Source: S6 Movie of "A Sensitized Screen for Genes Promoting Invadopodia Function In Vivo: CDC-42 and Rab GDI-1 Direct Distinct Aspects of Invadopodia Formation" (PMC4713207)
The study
In the L3 larva, the anchor cell, a specialised uterine cell, crosses the basement membrane beneath it to reach the vulval cells, using small F-actin-rich membrane protrusions called invadopodia. The authors ran an RNAi screen in living worms for genes affecting this and followed up several, including gdi-1, which encodes a Rab GDP dissociation inhibitor, a type of protein linked to membrane trafficking.

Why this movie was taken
It is one of a set of matched lateral-view time-lapses comparing untreated and treated animals. This anaesthetised worm was fed gdi-1 RNAi from the L1 stage. Cyan is mCherry::PLCδPH, expressed in the anchor cell, which reports the phospholipid PI(4,5)P2, a component of invadopodial membrane. Magenta is laminin::GFP, marking basement membrane. Single panel: a 3D reconstruction from spinning disc confocal stacks, one frame per minute for 40 min. Scale bar 5 µm.

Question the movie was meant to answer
Where in the anchor cell is the PI(4,5)P2 marker over time in a gdi-1 RNAi animal, and does its distribution change?

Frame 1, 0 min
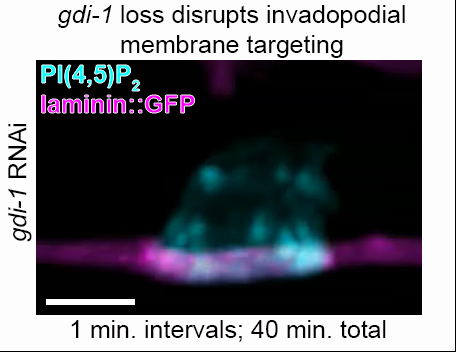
The anchor cell sits on the basement membrane that separates the uterus from the vulval precursor cells below, and its basal surface is the invasive face. In normal anchor cells, known from other work, F-actin-rich protrusions form there, and lysosomes fuse with that face to supply membrane and proteases for invasion [PMC7815685]. Rab GTPases direct such traffic. GDI extracts inactive, GDP-bound Rabs from membranes, keeps them soluble and returns them for reuse [PMC6548291], so depleting GDI-1 should leave Rabs stranded and delivery poorly aimed. The movie tests whether the PI(4,5)P2 membrane still reaches and stays at the invasive face.

At the start, this cell's PI(4,5)P2 marker is split between two places. The strongest signal lies along the basement membrane, but unevenly, peaking at one end of the contact. The rest includes discrete spots, some about 1 µm above the laminin and others about 4 µm up, on the lateral and apical sides. The high spots are the more suspicious: the study's untreated cell also starts with a bright spot just above its base, but has no such array of high ones. They are probably mis-sorted or stalled vesicles, though the reconstruction cannot separate them from plasma membrane patches. Basal targeting clearly still works at least in part. Laminin runs beneath the cell without an obvious gap, so no breach is evident.

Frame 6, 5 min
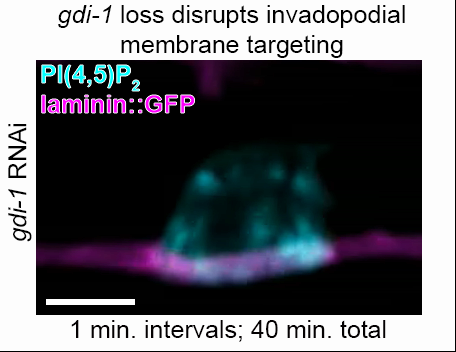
The anchor cell keeps its divided PI(4,5)P2 distribution, with only a modest rearrangement of the pool just above the base. The compact spot near the middle of the cell becomes fainter and more diffuse, and the paired spots on the side away from the strong basal patch blur into a streak along the lateral edge. This could be membrane carriers dispersing or moving out of focus, since neither is seen to fuse with the basal surface. The high lateral and apical spots stay nearly in place, which fits stalled compartments or stable plasma membrane patches better than carriers in rapid transit.

The basal marker remains concentrated at the same end of the contact, so targeting is still uneven. Laminin stays continuous beneath the cell, and its slight tilt probably reflects movement of the tissue. The image is unchanged through 4 min and then shifts in one step, probably because frames are repeated, so neither pause nor speed can be read as trafficking kinetics.

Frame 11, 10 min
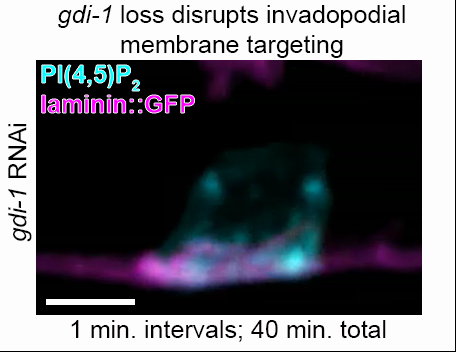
The anchor cell is concentrating its basal PI(4,5)P2 into a tighter focus without clearing the marker from its sides. The broad patch at the strong end of the contact condenses by 7 min into a compact spot that persists through 10 min. This could be a cluster of invadopodial membrane or carriers held just above the surface; without an F-actin marker the two cannot be told apart. Elsewhere along the base, patches brighten and fade from minute to minute, so some basal membrane remains dynamic.

The streaks and spots above the base weaken, as does the high spot nearest the middle, so not all the high spots are as stable as they looked earlier. The two on opposite flanks persist, consistent with poorly recycled membrane. Delivery to the base is not established, because loss of focus or bleaching could also dim the internal pool.

At 10 min laminin abruptly broadens and rises along the cell's lower edge, probably because the sheet tilted into view. No breach is evident.

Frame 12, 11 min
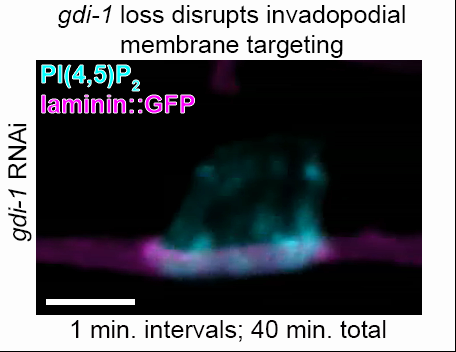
The anchor cell's basal PI(4,5)P2 is spread out again. The compact spot at the strong end of the contact has become a broader patch that continues up the adjacent lateral edge. Fainter patches appear just above the base, near the middle and toward the opposite end. The tight focus was therefore temporary, and the marker still spills beyond the invasive face. Invadopodial membrane may be dispersing or carriers may be gathering above the base, but neither is seen to move from one pool to the other.

The high spot on the flank above the strong end persists. The one on the opposite flank shrinks and dims, which weakens the earlier reading of both as long-lived, poorly recycled membrane.

Laminin returns to a smooth, continuous band, supporting tilt as the cause of its broadening at 10 min. The same reorientation could account for some of the PI(4,5)P2 changes, including its fuller overlap with laminin, so that overlap is not evidence of a breach.

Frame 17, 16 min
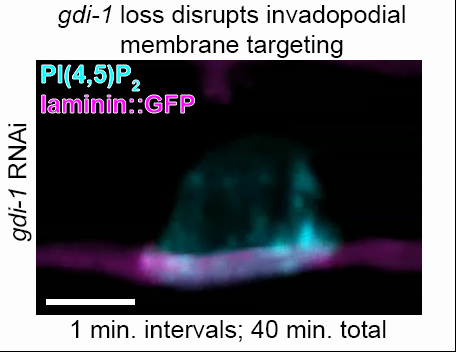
The anchor cell is gathering PI(4,5)P2 at one basal corner and along the lateral side above it, so its mis-targeting is becoming more lopsided rather than resolving. From 13 to 14 min the broad patch condenses into a bright cluster just above the laminin, which persists through 16 min. Over 15-16 min the flank above carries a beaded column, where the high spot elongates and a second appears below it. This could be carriers stalled along a route to or from the base, or folded lateral membrane; no spot is seen travelling into the cluster.

Meanwhile, the patch just above the opposite end of the base fades, and the one nearer the middle weakens. Marker still overlaps the laminin at that opposite end, so some basal targeting probably survives.

The high spot on the opposite flank remains through 16 min, so its dimming at 11 min was probably flicker rather than turnover. Laminin stays continuous, with no evident breach.

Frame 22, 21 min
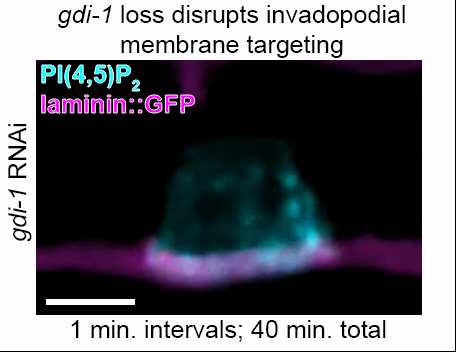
The anchor cell's corner PI(4,5)P2 cluster becomes smaller, while the marker on the flank above resolves into discrete spots. The cluster stays large through 18 min, then its bright area halves at 19 min, although the spot that remains is almost as bright as before. The basement membrane above the cell also changes shape at 19 min, so a changed view may explain much of this shrinkage. The beaded column sharpens into one clear round spot at 19 min and two by 20-21 min. The lower one now seems to sit inside a faint outer cell edge, favouring an internal compartment over folded lateral membrane, although the projection could mimic this. Stranded Rabs would probably leave such carriers unable to complete delivery or recycling, but no spot is seen leaving the cluster.

Basal marker is still present: a patch beside the corner brightens at 17 min, then overlaps the laminin more broadly, while the overlap at the opposite end is weaker. Targeting therefore looks lopsided. The high spot on that opposite flank fades after 16 min, so it was not as lasting as I suggested, and a faint one nearer the middle becomes clearer from 18-19 min. Laminin stays continuous.

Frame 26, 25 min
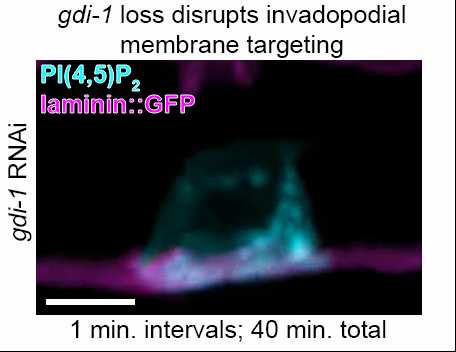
The anchor cell keeps its PI(4,5)P2 divided between the invasive face and one flank, and a changed viewing angle now shows more of both. Through 23 min the two flank spots persist above the bright corner, consistent with slowly recycled carriers. At 24 min laminin abruptly broadens and the basement membrane above the cell changes shape too, so the animal or tissue probably turned rather than the cell remodelling within a minute.

In this view, marker patches overlap laminin at both ends of the base, so basal targeting at the opposite end is better preserved than I inferred at 21 min. By 25 min a mottled wedge joined to the bright corner surrounds the flank spots, but both remain detectable within it, roughly 2.5 and 4 µm above the laminin as before. Discrete compartments embedded among other carriers, or seen against obliquely viewed lateral membrane, would both fit. The high spots nearer the middle and on the opposite flank come and go across 24-25 min, so they cannot be followed as individual vesicles. Laminin shows no evident breach.

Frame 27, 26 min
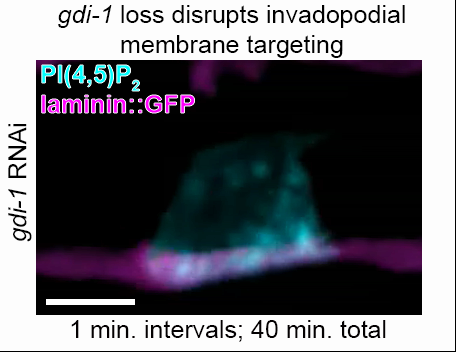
The anchor cell still holds PI(4,5)P2 at both its invasive face and one flank, but the flank pool now looks weaker and the basal pool patchier. The mottled wedge above the bright corner thins into faint, separate patches, while the corner spot narrows but persists. Along the base, the marker resolves into distinct foci overlapping laminin, one toward the opposite end and one nearer the middle, with another patch just above the latter. These could be invadopodial membrane clusters, but without F-actin that is a guess.

The cell outline and the basement membrane above shift in the same minute, so renewed turning may explain much of the wedge's fading; marker moving from flank to base is not shown. The high spot nearest the middle persists from 25 min, so at least one apical-side pool survives this change of view, consistent with continued mis-targeting. Laminin remains continuous, with no evident breach.

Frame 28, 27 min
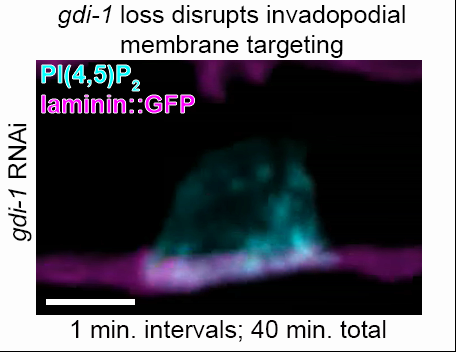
The anchor cell again has prominent PI(4,5)P2 along its flank, so the weakening I described at 26 min was temporary rather than a lasting loss of that pool. A patch midway up the flank brightens and lies inside the outer cell edge, with another near the top of that side, while the corner spot persists just above the laminin and remains the brightest. Carriers clustering between the flank and base would fit, as would lateral membrane seen obliquely; no patch is seen travelling.

At the base, the focus toward the opposite end spreads into a weaker, diffuse overlap with laminin, whereas the one nearer the middle persists. One focus dispersing while its neighbour stays would suit local invadopodial turnover. The cell and both basement membranes shift together in this minute with little change in the membranes' shape, so turning probably explains less here than it did at 24 min, though it is not excluded. The high spot nearest the middle persists. Marker therefore remains both at and away from the invasive face, and laminin shows no evident breach.

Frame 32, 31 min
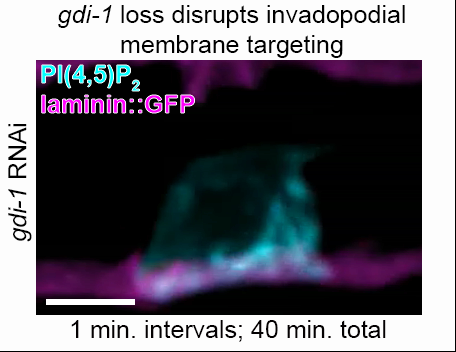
The anchor cell builds a second strong PI(4,5)P2 focus at its base, nearer the middle than the old corner, while its flank pool changes from a spot to strands. The mid-flank patch condenses into a compact spot at 28-29 min, then gives way by 30 min to a wedge of strands tapering up from the base. Even at its clearest, that flank spot is dimmer than the marker at the base. The neighbouring basal patch, already broadening at 29 min, sharpens just above the laminin by 30 min and extends along it by 31 min. It is now about a third brighter than the corner spot, which weakens slightly but persists about 2 µm away.

This timing would suit carriers reaching the invasive face, so some delivery may survive GDI-1 depletion. The basement membrane above the cell nearly keeps its shape from 28 to 31 min, so turning is a less likely cause than at 24 min, although the cell's apical outline does change at 30 min. No spot is followed into the base. The strands border a dark central region, probably the nucleus, and could be crowded carriers or folded lateral membrane.

The high spots nearest the middle fade by 31 min, but the upper flank spot persists, so marker remains mis-targeted. Laminin arches beneath the cell without an evident breach.

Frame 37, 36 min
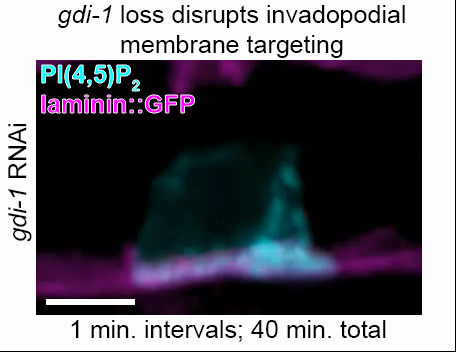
The anchor cell is consolidating PI(4,5)P2 at the invasive face while its flank pool thins but does not clear. Two basal foci, one nearer mid-base and one at the old corner, stay about 2 µm apart through 35 min. Both thicken from 34 min, and by 36 min they have joined into one broad cluster overlapping the laminin. From 34 min the wedge above narrows to two thin, beaded strands, which would fit carriers or lateral membrane draining into the base. The basement membrane above the cell hardly changes shape over these minutes, so much of this is probably real rearrangement, although the laminin flattens at 36 min and nothing is followed downward.

A small spot on the middle of the base at 31 min may be the one that bulges inward at 32 min and stands clear, about 0.9 µm above the laminin, at 33 min. If so, the cell could be retrieving membrane from the invasive face, but two different spots would look the same at one frame per minute. It becomes a faint row nearer the base at 34 min and is nearly gone by 36 min.

The upper flank spot persists, as does weak marker on the opposite flank, so mis-targeting remains. Laminin is fainter beneath the cluster than at the opposite end, as it already was at 31 min, but it is continuous, with no evident breach.

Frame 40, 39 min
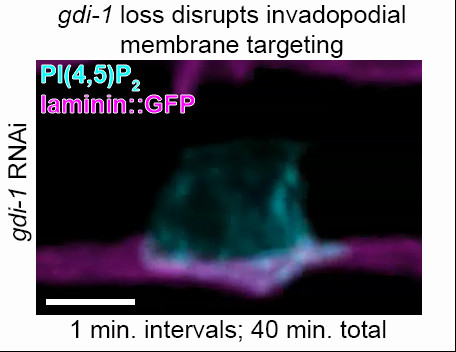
The anchor cell loses most of the bright PI(4,5)P2 focus at its invasive face by 39 min, although the base is not emptied. At 37 min the basal cluster tightens into a bright focus, with a spot just above it where the flank strand meets the base. By 38 min the focus loosens. At 39 min the marker overlapping laminin falls by about a quarter, leaving weaker patches along the base and at the old corner, while the total signal from the cell changes little. Invadopodial membrane collapsing without steady resupply would fit. But laminin, cell outline and the basement membrane above all change shape in that same minute, having been steady at 37-38 min, so turning may account for much of the apparent redistribution.

The flank retains its upper spot throughout, and a mid-flank patch sharpens from 38 min. Diffuse marker inside the cell is also more evident at 39 min, consistent with persistent mis-targeting or a more oblique view.

Laminin now dips well over 1 µm beneath the former cluster, through tilt or possibly pushing by the cell. The study's untreated cell rests on a sheet bowed down by about 1 µm throughout its movie, so a dip is not peculiar to this animal. Laminin is continuous and now nearly even along the base, with no evident breach.

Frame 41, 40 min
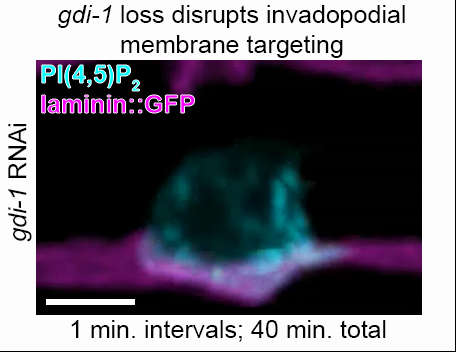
The anchor cell again gathers PI(4,5)P2 at its invasive face, so the weakening at 39 min was brief and not a collapse of basal targeting. A bright patch returns just above the laminin near the old corner, and a small spot appears within the laminin nearer mid-base. That spot could be a nascent invadopodium pressing into the sheet, but one frame without F-actin cannot show this. The cell's apical outline rounds in the same minute, but the basement membrane above it keeps the shape it had at 39 min, so turning explains this return less easily than the preceding loss.

The flank pool does not empty in exchange: its mid-flank patch lengthens into a bar, and spots sharpen on the opposite flank. The diffuse internal marker at 39 min gives way to darker central areas, so it was probably partly an oblique view.

Over 40 min, the base stays the most densely marked part of the cell, yet bright patches more than 2 µm above the laminin are present at every time point. That fits GDI-1 loss impairing rather than abolishing targeting. Laminin still dips beneath the cell, with no evident breach.

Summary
Known from other work, the anchor cell breaches basement membrane with F-actin-rich protrusions supplied by lysosomes that fuse at its basal face [PMC7815685]. GDI retrieves inactive Rabs for reuse [PMC6548291], so its depletion probably leaves this traffic poorly directed.

Here the anchor cell starts with PI(4,5)P2 split between an uneven basal pool and scattered spots above it. The basal pool tightens by 7-10 min, spreads at 11 min, and clusters at one corner from 14 min, with a beaded column on the flank above by 16 min. That flank pool becomes discrete spots by 20-21 min, a mottled wedge around them at 25 min, and strands by 30 min. A second basal focus forms nearer mid-base at 30-31 min and joins the corner focus by 36 min. The basal cluster weakens sharply at 39 min and partly returns at 40 min. The flank keeps marker throughout.

Laminin shows no evident breach, though it dips beneath the cell from 39 min. The view changes most at 10-11, 24 and 39 min, when the basement membranes change shape too, so sudden shifts at those times are unsafe. From 28 to 38 min the view is steadier, and the gathering of marker at the base is more likely real.

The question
In this animal, PI(4,5)P2 is densest at the invasive face, two to three times the density higher in the cell, but also lies along the flanks and in spots above the base, some probably internal. Its distribution changes repeatedly without becoming confined to the base: 0 and 11 min show the split, 25 and 31 min the prominent flank pool, and 40 min its persistence.

The study's untreated movie sharpens the contrast. Its cell also has diffuse marker above the base and, for about the first 20 min, a bright spot 1-2 µm above it. The overall share of signal more than 1 µm above the laminin is about a third in both cells, so bulk mis-targeting is not evident here. The difference lies in discrete bright patches more than 2 µm up, present at every time point after gdi-1 RNAi but in only 7 of 39 untreated frames. In the lin-3 RNAi animal, which lacks the vulval cue, about two thirds of the signal lies away from the base.

The movie answers where the marker is and that it moves, but why only partly. It supports impaired but not abolished targeting. One animal per condition cannot establish that gdi-1 loss is the cause, and projection, turning and repeated opening frames prevent following most carriers or measuring rates.

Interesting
1. The anchor cell's mislocalised PI(4,5)P2 favours one flank, whose half of the cell holds about 54% of the signal above the base at first and about two thirds at 25-31 min. Recycling compartments may cluster beside the probable nucleus, or lateral membrane may be folded there. Confidence is moderate for the asymmetry, low for its cause, and the untreated cell's low spot also sits to one side. Rab and lysosome markers, with a separate plasma membrane label, would distinguish these, and more animals would show whether the side is consistent.

2. A basal PI(4,5)P2 spot seems to leave the invasive face between 31 and 33 min, bulging inward and then standing about 0.9 µm above the laminin. This could be membrane retrieval, suggesting that removal still works when delivery is poorly aimed. Confidence is low at one frame per minute; faster imaging with an endosome marker would test it.

3. Laminin bends down about 1.5 µm beneath the cell at 39-40 min without an evident gap. The cell could be pushing on a sheet it has not opened, though tilt is equally plausible. The untreated sheet is bowed by about 1 µm throughout, so the dip is not a gdi-1 effect by itself; the unusual feature may be the flat sheet seen earlier. Confidence is low. F-actin imaging, end-on views of the sheet and later scoring of invasion would test it.

